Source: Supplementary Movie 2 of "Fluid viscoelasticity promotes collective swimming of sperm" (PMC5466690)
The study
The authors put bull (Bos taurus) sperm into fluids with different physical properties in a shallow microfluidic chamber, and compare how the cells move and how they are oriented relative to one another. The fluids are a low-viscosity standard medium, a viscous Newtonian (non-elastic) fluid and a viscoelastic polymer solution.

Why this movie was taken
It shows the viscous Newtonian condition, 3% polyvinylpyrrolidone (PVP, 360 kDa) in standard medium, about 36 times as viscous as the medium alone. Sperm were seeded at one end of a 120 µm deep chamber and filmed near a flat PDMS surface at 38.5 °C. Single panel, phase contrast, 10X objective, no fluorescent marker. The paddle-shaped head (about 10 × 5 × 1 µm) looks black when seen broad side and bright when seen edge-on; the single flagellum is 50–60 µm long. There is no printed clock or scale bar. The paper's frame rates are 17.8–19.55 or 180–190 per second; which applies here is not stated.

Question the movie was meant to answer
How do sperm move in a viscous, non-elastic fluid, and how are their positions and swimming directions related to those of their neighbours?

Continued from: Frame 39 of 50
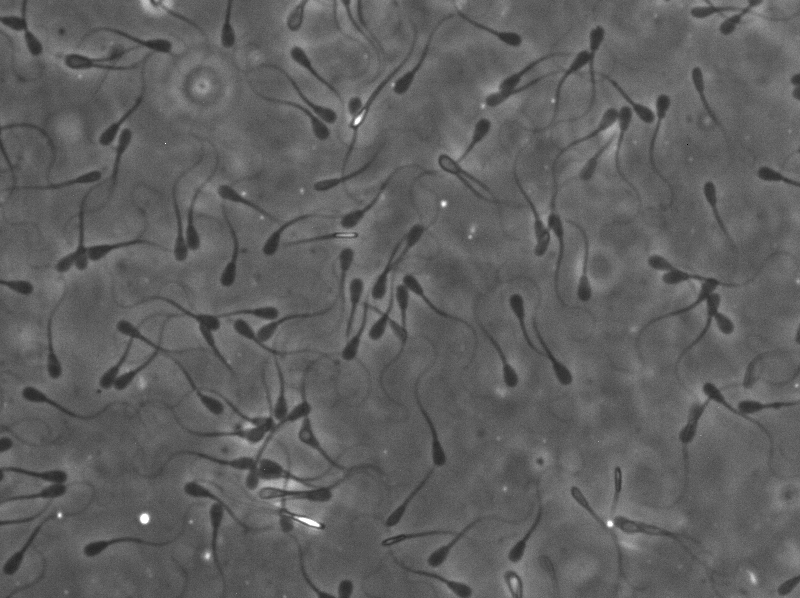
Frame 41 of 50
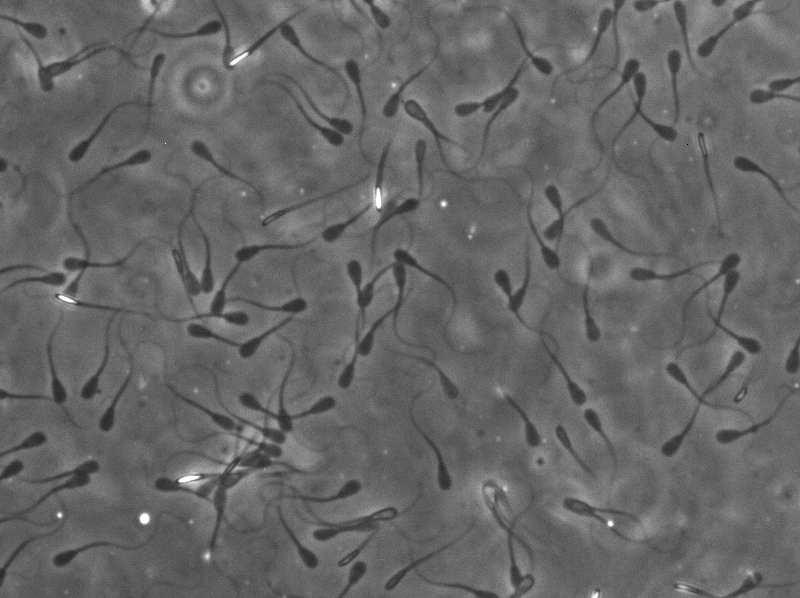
The sperm show that shared heading keeps neighbours together only while their speeds and courses match. Left of centre, the rightward tandem holds its spacing as each cell gains just over one head length. Just below, two leftward cells that had drawn close separate: the leader gains about two head lengths to the other's one. The down-left pair that had swum with heads touching also drifts apart, one cell curving downward and gaining nearly two head lengths to its partner's one, so no bond formed.

The lower left crowd now contains several rightward heads packed almost level, advancing only about one head length. Slow, similar pace probably lets this local alignment persist while other sperm pass through it.

Posture again accompanies speed. From the crowd's lower edge, an outlined cell heading left turns bright edge-on, gains over three head lengths and draws level with a broad-side neighbour that gains one. Another cell swims up past two downward cells, gaining over three as it goes from narrow to broader and back to narrow and outlined. Neither downward cell visibly scatters, consistent with passage at different heights.

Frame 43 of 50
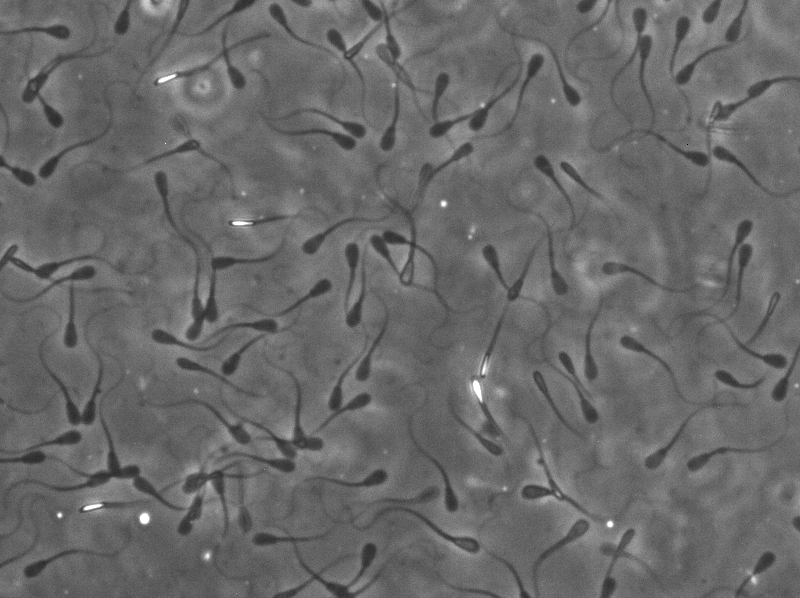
The sperm again align both by sharing a pace and by turning, and neither binds them. Near the centre, an upward broad-side cell swings toward the upper left as it gains nearly two head lengths, drawing level with a slower cell on that course. An edge-on cell meanwhile swims down past both, becoming broader and outlined over about three and a half head lengths. Brief contact with either neighbour might have turned the cell, but so could an asymmetric beat.

Slow, matched pairs persist: above centre to the left, two rightward cells stay parallel while each gains less than one head length. At the left, two downward cells converge until their heads nearly touch.

The lower left crowd loosens as its members leave on different courses. One stays edge-on and gains over four head lengths, overtaking a broad-side neighbour that gains about one. Right of centre, a downward sperm speeds up as it turns edge-on, consistent with roll reducing wall drag, and meets an upward edge-on cell head to head.

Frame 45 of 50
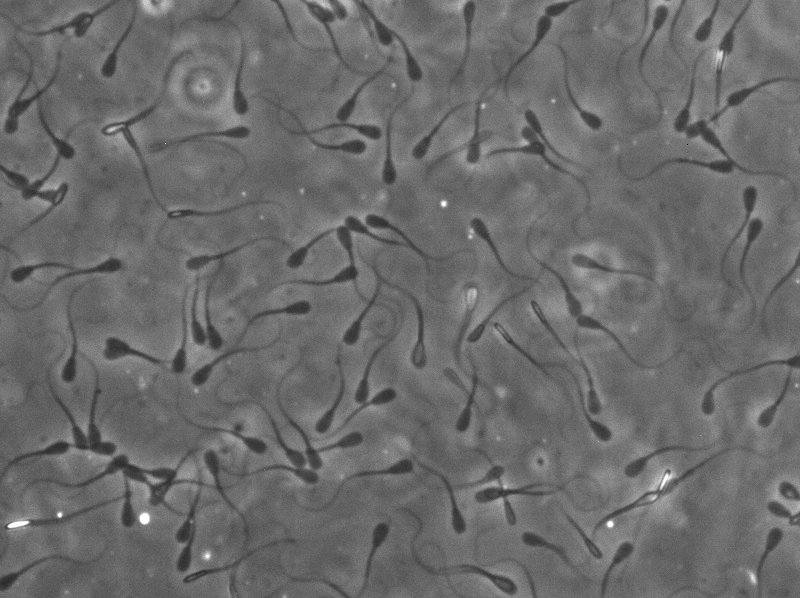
The sperm pass even a head-on meeting without locking together. Right of centre, the upward edge-on cell becomes outlined and blurred over about four head lengths, probably swimming off the surface. Its downward opponent rolls from edge-on to broad and slows, as expected nearer the wall, but continues downward. They probably slipped past at different heights.

Neighbours also become aligned where courses converge. In the lower crowd, a downward sperm swings down and right as a rightward cell leaves its head, and ends nearly parallel with a slower neighbour, their heads almost touching. Contact may have turned it, although an asymmetric beat remains possible. Above centre, three upward or up-left cells bring their heads together at similar speeds.

Slow matched pairs persist: the downward pair at the left stays close as each gains about one head length, until it meets rightward sperm across its path. An edge-on cell below gains over three and leaves its neighbours behind. Order is still local and transient.

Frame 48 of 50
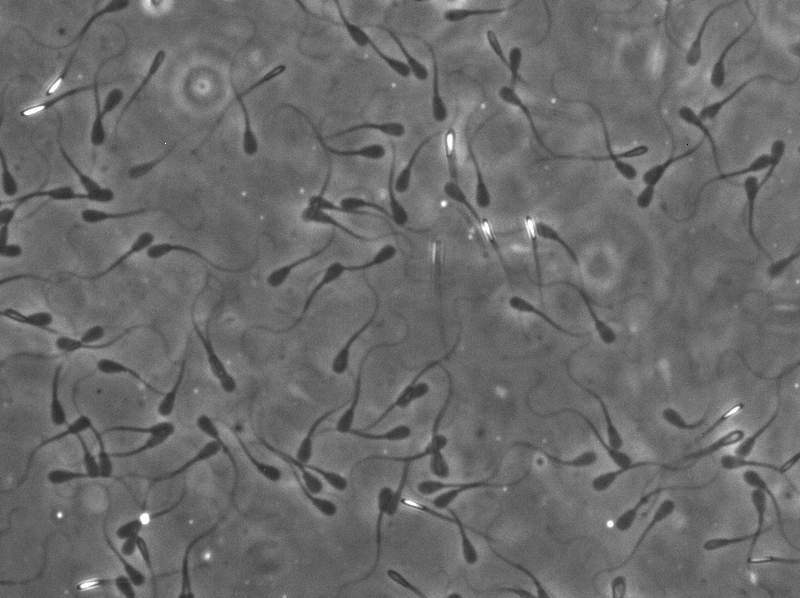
The fast sperm here are persistent rollers. Near the centre four cells swim up or up-left on roughly parallel courses, covering about four to seven head lengths, and all end bright and edge-on. Two turn from outlined to broad and then edge-on at about the same time, but they advance at an almost steady pace throughout, so turning broad does not by itself slow a cell. Speed probably depends more on the swimming mode, rolling off the wall or sliding flat along it, than on the head's momentary orientation. In other work bull sperm confined flat within a micrometre of a surface swam about half as fast as freely rolling ones (PMC4667638). Their similar turns could be coincidence, and their unequal speeds spread them out. The fastest crosses a flat, broad-side sperm that gains about two head lengths without visibly deflecting it.

Slow sperm keep their neighbours longer. The two rightward cells above and left of centre remain parallel, gaining about one head length each, and the three up-left cells below them stay together at similar speeds. Viscosity alone still yields only local order, without a common heading.

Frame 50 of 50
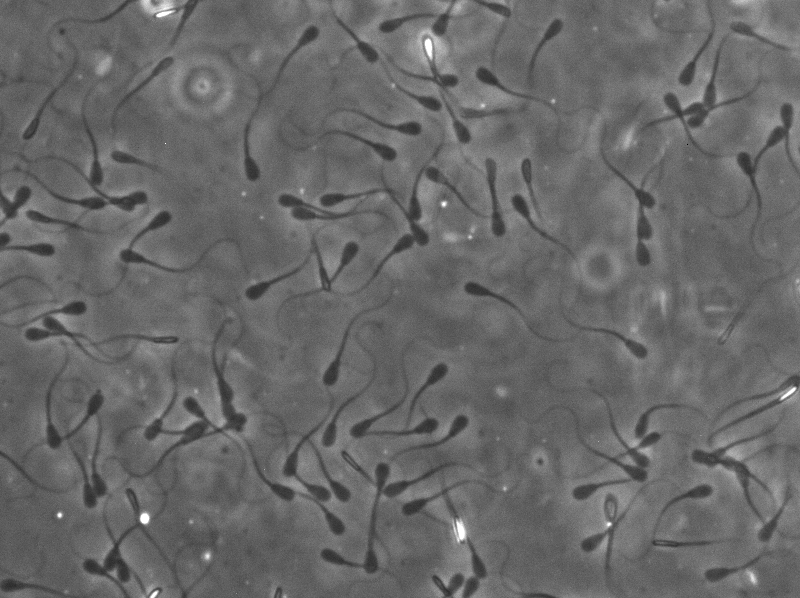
The last interval again shows local order without binding. Two rolling upward sperm stay level as each gains about two and a half head lengths, but one goes from edge-on to broad to outlined while the other ends narrow and dark, so a shared course does not require a shared roll phase. The latter meets a downward broad-side cell head-on, and both continue, probably at different heights.

Right of centre, turning helps build a single file: two cells pointing down-left swing downward, and a third from a down-right course falls in behind. Contact could help, but the first two turn the same way as most slow cells in this movie, to their left as displayed, so asymmetric beats may be enough. An outlined cell leaves this meeting up and right. Slow neighbours also persist: the rightward pair and three leftward cells each gain about one head length or less.

Viscous drag therefore permits brief alignment, yet the population ends without a common heading. Whether elasticity would hold groups together requires the viscoelastic comparison.

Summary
Each bull sperm drives itself by dynein-powered flagellar bending against viscous drag. With negligible inertia, it advances only while it beats. Times are given as frames. Flat-swimming cells gain about 0.6 head length (6 µm) per frame; a companion close-up of such a cell in PVP gives about 50 µm/s and a 12 Hz beat if filmed at the fast rate. Frames are therefore probably about 0.12 s apart, and the movie lasts roughly 6 s.

From frame 1 to 50 the population stays motile, crowded and mixed in heading. Most cells swim broad side, probably along the wall. Others roll repeatedly and usually move faster, 1.2–2.1 head lengths per frame: about six to seven head lengths against two in frames 10–14, and four to seven against two in 45–48. Momentary head posture does not set speed, since rollers can keep their pace when they turn broad (45–48) and some broad-side cells are fast (32–35).

Chance crossings gather cells and then release them (8–14, 19–21, 37–39). Matched neighbours stay together longer, like the downward trio (17–24) and the upward pair (21–29, apart by 35). Among close pairs, half of the aligned ones part in about four frames, crossing ones in two and opposed ones in one.

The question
In viscous, non-elastic fluid, these sperm swim mainly as individuals. Some slide broad side and others roll, and most crossings cause little visible deflection. A triangle forms and opens (10–14), overtakers leave their neighbours (14–17), opposing streams separate (19–21), and the final frame still has no common heading.

Neighbours share a heading only within about one head length: mean agreement (1 if parallel, 0 if random) is about 0.4 below 7 µm, 0.10 ± 0.05 at 7–10 µm and near zero beyond 15 µm. A shared axis is commoner than a shared direction, as contact between elongated cells would give. The companion standard-medium movie shows no positive agreement at these distances. In the viscoelastic movie agreement is 0.29 at 7–10 µm and still 0.15 at 15–25 µm, and cells visibly swim in packs. So viscosity alone does not reproduce the grouping seen in the elastic polymer, which later work also reports as dynamic clusters (PMC9535079). These are single movies, and the viscoelastic field is more crowded, so density may contribute.

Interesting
1. Rolling sperm outpace most broad-side cells (10–14, 45–48). These are probably two swimming modes: bull sperm flat within a micrometre of a surface swim about half as fast as rolling ones (PMC4667638), and non-rolling bull sperm are slower in PVP (PMC8387022). I am confident of the speed difference, less so of the cause here, since height was not measured. Three-dimensional tracking of height, roll and beat, at a known frame rate, would test it.

2. Some sperm turn until nearly parallel with a slower neighbour (27–29, 43–45), and three form a file (48–50). Contact or hydrodynamic torque could do this, but about three quarters of slow cells curve the same way, to their left as displayed, by about 2–3° per frame, and this is no stronger beside a neighbour. An asymmetric beat, known to make non-rolling bull sperm circle (PMC8387022), is therefore the simpler explanation for most turns. Comparing turns near neighbours with those of isolated cells, at several densities, would separate them.

3. Sperm on opposing courses pass with little visible deflection (10–14, 43–45). Two side-by-side cells roll in step for three frames and then slip (36–39), while others share a course but not a roll phase (48–50). Traffic may be layered by height, with at most weak, short-range coupling. I am moderately confident of the passing, less so of the layering. Confocal or holographic imaging of crossings, and shallower chambers that force contact, would test it.

